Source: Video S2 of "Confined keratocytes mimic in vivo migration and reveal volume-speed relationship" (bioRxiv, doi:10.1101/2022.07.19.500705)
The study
The authors compare basal epidermal cells (keratocytes) in the wounded tail fin of living zebrafish larvae with the same cell type isolated in culture. They test how squeezing isolated cells under a ceiling, or changing the osmolarity of the medium, affects cell shape, volume and speed.

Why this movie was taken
It is the isolated, unconfined reference, made for comparison with a movie of cells in the wounded fin. A keratocyte taken from a 2-day-old larva sits on collagen-coated glass, with no ceiling and no wound. It expresses LifeAct-EGFP, which labels filamentous actin (shown in grey, brighter where there is more). Spinning-disk confocal stacks, 10 s apart, 0 to 2.7 min by the printed clock, at room temperature. Top: maximum-intensity projection seen from above. Bottom: XZ reslice (side view) taken along the white line. Images are gamma-corrected, so faint parts look brighter than they are, and binned by two. Scale bar 10 µm.

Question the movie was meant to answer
What shape does an isolated keratocyte have from above and from the side, where is its actin, and how do its shape and position change over time?

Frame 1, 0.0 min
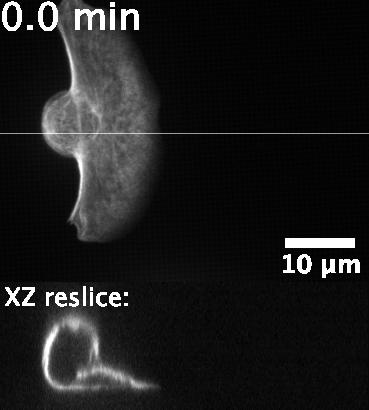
This is a single basal epidermal keratocyte, a cell built for gliding. In keratocytes generally, a branched actin network polymerises at the front and pushes the membrane forward, adhesions hold that network nearly still against the substrate, and myosin II contracts and helps disassemble it at the rear, pulling the cell body along. With no neighbours, ceiling or wound, this cell shows what shape and motion the machinery produces by itself, the reference for the confined cells and those in the fin.

The cell is already polarised. It has spread a crescent-shaped lamellipodium more than 30 µm wide, one tip running out of view, with a smooth convex front. LifeAct marks a mottled actin meshwork that fades toward the front, probably because the sheet thins there. Dense actin bundles line the concave rear on both sides of the cell body, where contractile actomyosin would be expected, though myosin is not labelled.

In side view, the body rises about 10 µm as a rounded dome at the rear, with a cortical actin shell around a dark interior that presumably holds the nucleus. Ahead of it, upper and lower actin layers converge into a thin wedge. The upper layer also runs back under the front of the dome and ends where, from above, a thin actin line crosses the body between the rear bundles. This is probably a stress fibre; in other fish keratocytes such fibres lie across the direction of travel and wrap the body (PMC6050267). This shape predicts movement toward the lamellipodium, but one frame cannot show it.

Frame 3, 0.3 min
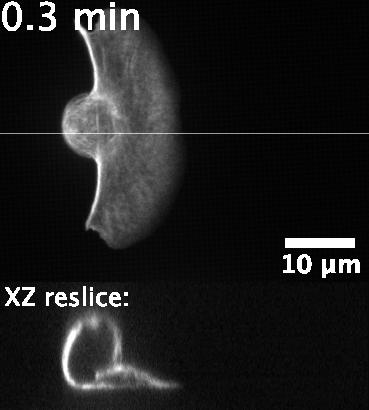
The keratocyte is gliding toward its lamellipodium, as its shape predicted. Its front and the rear of its body each advance about 3 µm in 20 s, roughly 9 µm/min, with similar progress in both 10 s steps. Front extension is therefore matched by rear retraction. The mottled actin in the wings moves much less over the glass than the cell does, as in keratocytes at intermediate adhesion, where the network is nearly stationary (PMC3086868). New assembly at the edge therefore probably drives the front, while actomyosin contraction and adhesion release bring up the rear.

The matching is less even at the lateral tips. One trailing tip, first running out of view, is pulled forward and inward by about 2 µm in the second step, and a notch opens between it and the wing. On the other wing, the pointed corner becomes a short spike by 10 s, with a new corner farther out. By 20 s the spike is absorbed and the outer corner is a point above a ragged slope. Adhesions there probably let go in jerks while the convex front stays smooth. Fine actin streaks now show in the wing whose tip retracted, perhaps bundles gathered by contraction.

In side view, the tall dome travels with little change behind a stepped wedge, whose front 3 to 4 µm is a thin sheet.

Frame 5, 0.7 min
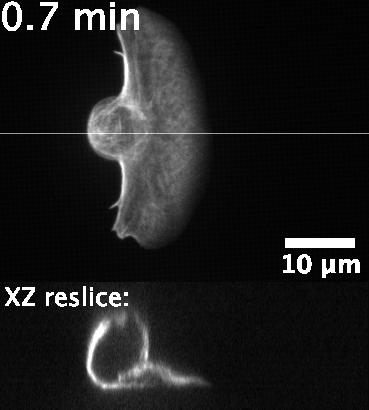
The keratocyte keeps gliding at about 11 µm/min, with its body rear and front each advancing about 3.5 µm in 20 s. Both 10 s steps are similar, so protrusion and retraction remain coupled; the gain over the earlier rate is close to measurement error.

The trailing corners show how the rear lets go. On both wings, the former corner narrows into a short, actin-containing spike and a new corner forms farther out; on one wing this second corner is ragged. The spikes resemble retraction fibres, but their tips move forward and inward with the cell, so they are not firmly anchored. Probably old adhesions have released and contractile actin at the rear is drawing their remnants toward the body. One spike clearly shortens in the second step. Streaks along that wing's rear margin fit such bundling, but myosin remains unseen.

The dome persists in side view, and the wedge stays stepped, with a thin front sheet about 4 µm long leading up to a thicker part beside the body. These releases barely disturb the cell's overall form. The actin line crossing under the body falls back slightly relative to it, so this fibre advances a little more slowly than the cell.

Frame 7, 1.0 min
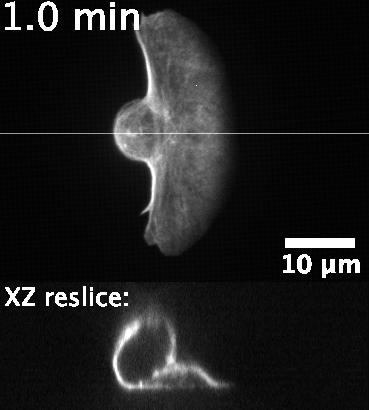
The keratocyte is still gliding at about 11 µm/min, in two nearly equal steps, while its trailing corners repeat the release cycle. Both earlier spikes disappear into the rear margin within the first 10 s, which supports their being released remnants rather than firmly anchored fibres. On the wing with the ragged corner, that corner first sharpens to a point, then becomes a new spike displaced forward and inward, with a fresh corner farther out. Adhesion thus probably fails locally and repeatedly, as rear tension gathers each freed edge into the concave actin bundle.

In side view, the stepped wedge straightens within 10 s, its thin front sheet filling out; by 20 s a raised shoulder has formed ahead of the dome and drops to a thin front again. Contraction around the body may have pushed cytoplasm forward, though one slice cannot exclude a local fold.

Beneath the dome, the fibre that ended the inner layer sinks onto the floor of the cell and lags farther behind, while the inner layer now ends about 2 µm ahead of it. The body is probably passing over one transverse cable and onto the next, as expected if it partly rolls; in other keratocytes, stress fibres turn around the moving body (PMC6050267).

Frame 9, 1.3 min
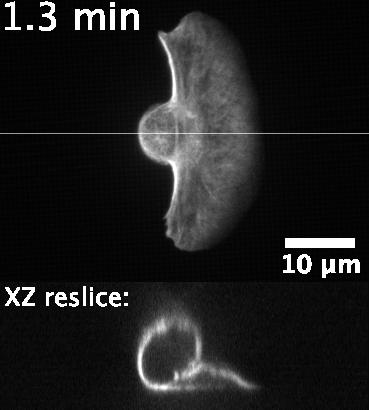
The keratocyte holds its glide at about 11 µm/min, the body rear advancing 3.5 µm in two equal steps, while its raised shoulder subsides. Ten seconds after the last note the upper actin layer still drops steeply from this shoulder onto a thin front sheet, but by the end it slopes almost straight to the tip. The bulge was therefore transient, which weakens sustained forward displacement of cytoplasm as its cause. The dome closes on it as it flattens, so the body may be catching up with a local fold or thickening.

The dome's cortex also moves and remodels. The dense actin patch on its upper rear extends forward over the crown as it fades into a more even shell, without loss of height, while beneath the dome the old transverse fibre slips rearward and the newer one brightens into a sharp line. Forward on top and rearward below fits a partly rolling body; in other keratocytes it rolls at about half the crawling speed (PMC6050267). The patch spreads too soon to prove it here.

At the trailing corners, release continues out of phase. One wing's spike is absorbed and its corner breaks into small teeth; on the other, the edge first scallops, then leaves a single actin-rich point beside a notch, probably where adhesions have just let go.

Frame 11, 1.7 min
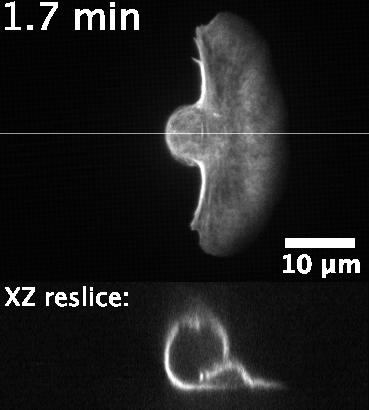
The keratocyte keeps gliding at about 11 µm/min, with front and body rear each advancing nearly 4 µm in two similar steps, and it rebuilds the raised shoulder ahead of its dome. In side view, the almost straight upper slope becomes a shoulder that drops onto a thin sheet about 4 to 5 µm long. The foot of this drop stays nearly fixed on the substrate, close to where the wedge tip was 20 s ago. The front has therefore probably assembled a new thin sheet beyond older, thicker lamellipodium while the body closes in from behind.

From above, LifeAct brightens in a broad band parallel to the front, roughly over that foot. This makes the isolated fold I suggested earlier less likely: the shoulder recurs and may span much of the cell, perhaps reflecting fluctuations in front thickness or actin density.

At the rear, one pointed corner becomes a spike carried several micrometres forward and inward, with a ragged corner farther out; the opposite wing's teeth merge into one point. The dome keeps its height.

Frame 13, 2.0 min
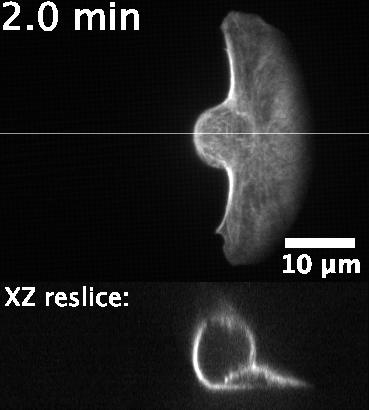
The keratocyte keeps gliding at about 11 µm/min, front and body rear each gaining nearly 4 µm in two similar steps, while the shoulder ahead of its dome subsides again. In side view, the upper actin layer softens to a gentle step, then slopes almost straight from the dome to the tip. The thin sheet itself thickens: where the foot of the drop met the substrate, the wedge now stands about 2 to 3 µm tall beside the dome. The body's approach alone therefore does not explain the smoothing; cytoplasm probably fills in behind the front. The straight wedge has now been seen at 0.8, 1.3 and 2.0 min with stepped forms between, 30 to 40 s apart, too few cycles to call a rhythm.

From above, the actin band spreads into a more even meshwork, consistent with the smoother slope. The bright transverse line under the body keeps slipping slowly rearward and fades.

At the rear, one wing's old spike is absorbed and its ragged corner becomes a new spike, which in turn shrinks to a nub beside a rounded corner. The other wing re-forms a point farther out, then draws it forward and inward.

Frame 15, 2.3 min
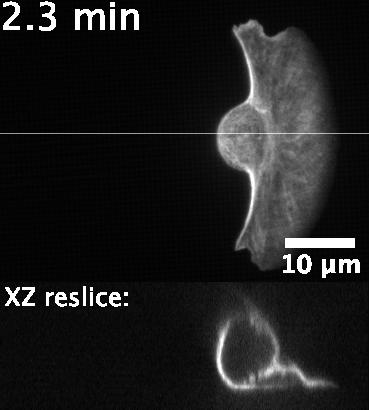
The keratocyte keeps gliding at about 10 µm/min, gaining roughly 3.5 µm at front and body rear in two similar steps, and rebuilds the shoulder ahead of its dome. In side view, the straight wedge breaks into a steep drop and a thin front sheet about 4 µm long. The foot of the drop again lies near the previous wedge tip and barely moves as the body closes in, supporting new thin sheet growing beyond older lamellipodium that then thickens. The repeat, about 40 s after the last one, hints at periodic front thickening; protrusion shows no matching pauses at 10 s sampling.

The lateral edge of one wing caves in, leaving a deep notch and a toothed corner about 4 µm across that lags behind the body. This larger corner is probably still partly anchored. The opposite wing absorbs its spike, then draws a new corner inward to a point.

A new transverse actin band becomes clear along the front of the body, from the short actin bar that persists at one body–lamellipodium junction toward the opposite rear bundle, and the body advances about 1 µm over it in the second step. It is probably the next stress fibre, replacing the faded line farther back. The dome's top becomes more peaked.

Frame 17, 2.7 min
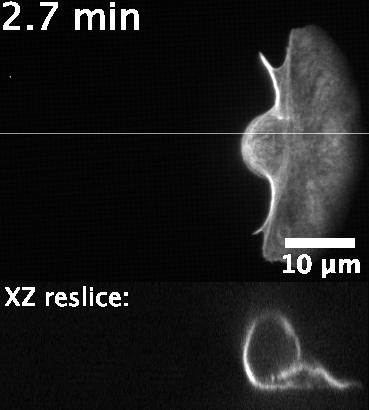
The keratocyte keeps gliding at about 10 to 11 µm/min, front and body rear both gaining 3.5 µm in two similar steps, while the lagging corner gives way. It first narrows to a forked tip as its notch deepens, then becomes a long actin-rich spike, its tip carried nearly 4 µm forward and as far inward over the 20 s. Its remaining adhesions have probably released. Behind the notch's outer edge, LifeAct marks a straight new rear margin, continuing as a line across the wing to the transverse band under the front of the body. A similar line runs from that band into the opposite wing. The cell is therefore probably assembling its next rear bundle ahead of the old one, while the body moves over the band by a further 1 µm.

The body shifts about 1 µm toward the opposite wing, perhaps because tension fell on the releasing side. The slice therefore cuts it off-centre, so its less peaked top may not be real reshaping. The front sheet thickens at first, making a double step, and the wedge then returns to one shoulder sloping to a thin tip about 3 µm long.

Over 2.7 min, the cell travels about 28 µm, keeping its tall dome and crescent despite jerky rear release.

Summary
The isolated keratocyte glides steadily without neighbours or a ceiling. Front and body rear each advance about 28 µm by 2.7 min, about 11 µm/min, so protrusion and retraction stay matched; the body also drifts about 3 µm sideways. The mottled lamellipodial actin moves only about 0.1 to 0.3 µm over the glass per 10 s, while the cell advances 1.8 µm. Actin assembly therefore probably pushes the convex front, while contractile bundles and adhesion release bring up the rear, but neither myosin nor adhesions are labelled.

The rear corners let go unevenly. A spike and a new corner farther out already show on one wing at 0.2 min and on both by 0.7 min, and the cycle repeats. The largest lagging corner appears at 2.3 min and becomes a long spike at 2.7 min, with a straight actin line ahead of it. The sideways drift began before this release, so the release cannot be its only cause.

The frontal wedge alternates between stepped (0.2–0.7, 1.0–1.2, 1.5–1.8 and from 2.3 min) and straighter (0.8, 1.3 and 2.0 min). These few cycles, 30 to 40 s apart, leave a regular rhythm unproven.

Transverse actin lines under the body fall back relative to it and are replaced from in front: one fades near 1.3 min, a second by 2.0 min, and a third appears at the front of the body by 2.3 min.

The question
The movie answers this clearly for one cell over 2.7 min. From above, the keratocyte is a crescent about 34–36 µm wide and 18 µm from front to rear, with a round body at its concave rear. From the side, a dome about 10 µm tall tapers into a thin frontal wedge. F-actin forms a mottled lamellipodial meshwork, dense rear bundles, a cortical shell around the body and thin transverse lines beneath it. Frames at 0.0, 0.7, 1.3, 2.0 and 2.7 min show that this form persists while the cell moves and its corners reshape. The slice is fixed while the body drifts sideways, cutting it more than 1 µm off-centre at the start and nearly 2 µm off on the other side at the end. With no volume measurement, small changes in dome outline cannot be read as reshaping. Differences from confined or fin cells need those movies.

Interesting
1. The body may roll over its own cables. An inner actin layer runs under the front of the dome, and through most of the movie its inner end matches a transverse line seen from above. These lines slip rearward relative to the body (from 5.9 to about 3.1 µm from its rear between 0.0 and 1.3 min), while a dense cortical patch extends forward over the crown between 0.7 and 1.3 min. In other fish keratocytes, stress fibres wrap the body and turn like a wheel, rolling it at about half the crawling speed (PMC6050267). The slip is clear; rolling here is a guess, because no mark was followed all the way round. Beads or photo-marked cortex, with myosin imaging, would test it.

2. Corners release out of phase, and by 2.7 min new actin lines on both wings join the third transverse band ahead of the old rear bundles. The cell may build its next rear edge before abandoning the old one. I am confident about the releases, moderately about replacement. Paxillin and myosin imaging at 1–2 s intervals, with myosin inhibition, would test it.

3. The frontal step recurs without visible pauses in advance, and its foot stays nearly fixed on the glass while new thin sheet grows ahead. Thin new lamellipodium may thicken behind the tip in bouts. I am unsure about periodicity. Longer, faster volumetric imaging with membrane and cytoplasmic markers would separate thickness from actin density.

